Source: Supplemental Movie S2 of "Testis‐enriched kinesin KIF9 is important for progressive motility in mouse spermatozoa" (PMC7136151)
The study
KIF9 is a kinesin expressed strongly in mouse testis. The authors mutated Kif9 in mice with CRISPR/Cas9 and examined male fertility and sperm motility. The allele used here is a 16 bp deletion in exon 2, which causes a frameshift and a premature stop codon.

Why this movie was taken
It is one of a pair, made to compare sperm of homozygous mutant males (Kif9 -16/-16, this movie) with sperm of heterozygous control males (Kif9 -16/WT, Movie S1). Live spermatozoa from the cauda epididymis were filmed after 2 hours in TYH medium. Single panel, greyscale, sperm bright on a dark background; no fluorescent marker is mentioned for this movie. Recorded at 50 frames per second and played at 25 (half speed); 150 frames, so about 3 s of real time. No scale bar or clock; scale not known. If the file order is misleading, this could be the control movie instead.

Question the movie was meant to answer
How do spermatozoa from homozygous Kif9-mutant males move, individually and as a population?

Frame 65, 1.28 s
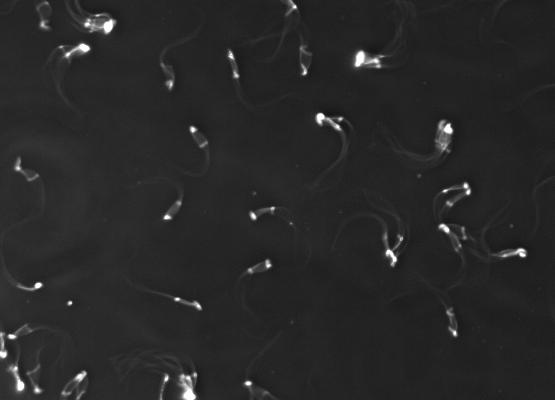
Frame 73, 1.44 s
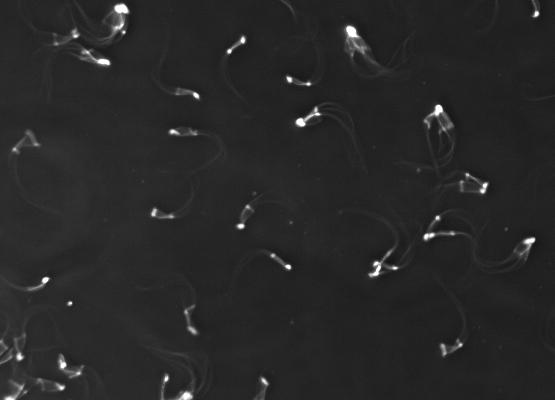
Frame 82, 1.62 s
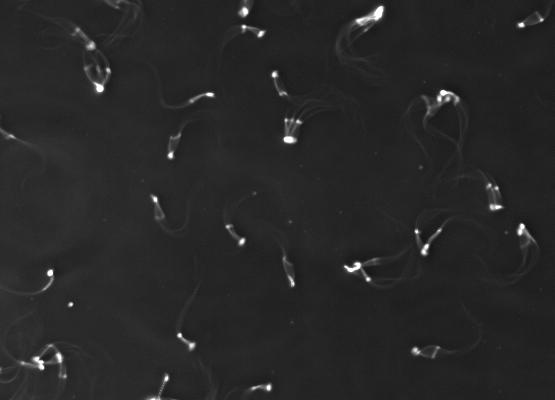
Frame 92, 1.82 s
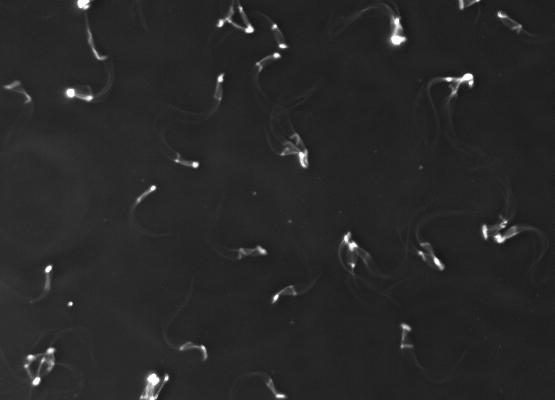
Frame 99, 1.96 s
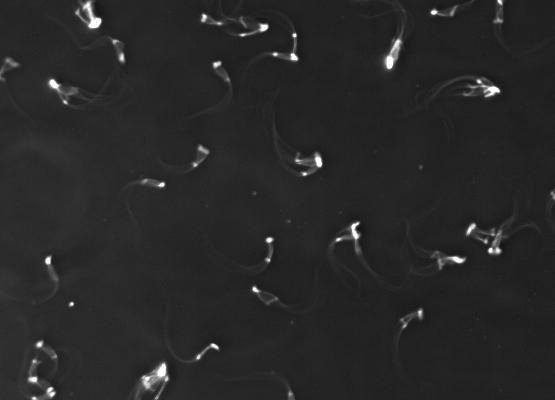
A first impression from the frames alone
A joined group reverses handedness as its flagella cross over in turn. Frames: the group circles counterclockwise with its tails on one side. Its midpieces splay by 1.52 s, and by 1.60-1.70 s tails arc down both sides of the shared heads. By 1.82-1.94 s the tails trail together on the other side and the group circles clockwise, which it does for the rest of the movie. Rolling of the whole group as one body should flip all tails together, so the split stage favours changes in individual flagella (inference). The group may behave like a vote, with its path set by the majority of bend biases.

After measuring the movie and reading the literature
A joined sperm group reverses its circling direction
In one of seven circling sperm bodies followed in a film of mutant mouse sperm, a group of three or four joined at the heads swung its tails to the other side at different times, and then circled the opposite way at nearly the same rate.

Two tests that the wider claim needs could not be run: whether each sperm rolls (cheeks are not resolved and there is one focal plane), and whether control groups do the same (the control movie could not be tracked). A third, the majority vote, was run and came out against it.

Sperm lacking KIF9 swim in circles, mostly with tails bent towards the hook side (Fig 4). Of seven bodies followed through the movie, six keep their circling sense and one, a head-joined group in the upper right, reverses. It turns counterclockwise at 356 +/- 5 deg/s for more than a turn and then clockwise at 331 +/- 4 deg/s, on a circle of nearly the same size.

Its tails do not cross together. One midpiece swings out at frames 69-74, a second is across by 81-83, and the remaining arm, which may hold two tails, follows at about 88-90. In between, long tails curve in opposite senses on the two sides of the heads. A one-sided bundle rolling rigidly should look narrow and foreshortened at that moment, so changes in individual sperm are more likely, though a bundle spread in depth is not strictly excluded. Signal near the heads stays level, so no cell joined or left.

The vote idea fails its test. The path of the heads changes sign at frame 70, as the first arm leaves, and turns clockwise while the rest are still on the old side. On the lap before, one arm also swung out, yet the path went on counterclockwise and the arm returned. Splaying is also common: five of the six non-reversing bodies show it.

What changes in each sperm is inferred. Single mouse sperm reverse their circling when they roll to the other cheek (PMC4354980). One apparently single wandering cell here changes turning sign twice. Rolling in turn is my preferred reading, but that paper says that attachment prevents rolling, and a switch of bend bias fits the pixels as well. Tail contact with a neighbouring pair is a possible trigger, but similar overlap at other times had no effect.

Reversal by flipping is known in single sperm and joined trios are known. What remains new is one joined group reversing with its tails out of step. Nothing links it to the mutation.

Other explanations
1. Whole group rolls rigidly: a one-sided bundle should align and foreshorten at mid-roll, but left and right arms are long, in focus and oppositely curved. A bundle widely spread in depth could still mimic staggered crossing; no 3D data. About 10%.
2. Each cell switches bend bias without rolling: fits the pixels equally well. About 30%.
3. Contact with the neighbouring pair's tails (frames ~73-90) triggers it: possible, but overlap at ~19-33 and ~138-144 gave no reversal. The path also changes sign at frame 70, before most of the overlap. About 20% that it mattered.
4. A cell joins or leaves: signal constant. <3%.
5. Splay is routine and incidental: 5 of the other 6 bodies had at least one run of 3 or more frames with midpieces >80 deg apart and did not reverse (some runs may include passing neighbours). So splay alone does not cause or predict reversal.
6. Tracking swap: signal and radius persist. <2%.

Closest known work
Nearest: PMC4354980 (opened, passages). Same: mouse sperm, circling sense set by cheek orientation, abrupt reversal by rolling in single or tethered cells, and a head-joined trio. Differs: its trio swims nearly straight and is called non-rolling, and no group reversing arm by arm was found in the passages read. Left as new: one joined group whose tails change side at different times and whose circling reverses.
PMC4123693 (opened, passages): Peromyscus aggregates, opposed thrust and straightness; no reversal of circling found.
PMC6023239 (opened, passages): rolling and counter-rolling of single mouse sperm.
PMC10164193, PMC7463926, PMC8471468, PMC1764683: search openings only, not opened; groups or agglutination.

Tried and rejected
Majority vote: path turning by stage does not follow the number of crossed arms. Splay as predictor: 5 of 6 non-reversing bodies also splay. My earlier statement that turning nearly stopped on the first lap rests on the axis only; the path did not slow. My earlier '9 clockwise, 9 counterclockwise' counted track fragments, some from one body, and is withdrawn. My earlier 'trio' is widened to three or four cells. Control tracking failed; one script crashed and was rerun. Cheek orientation, 3D shape and trigger cannot be tested in this movie.

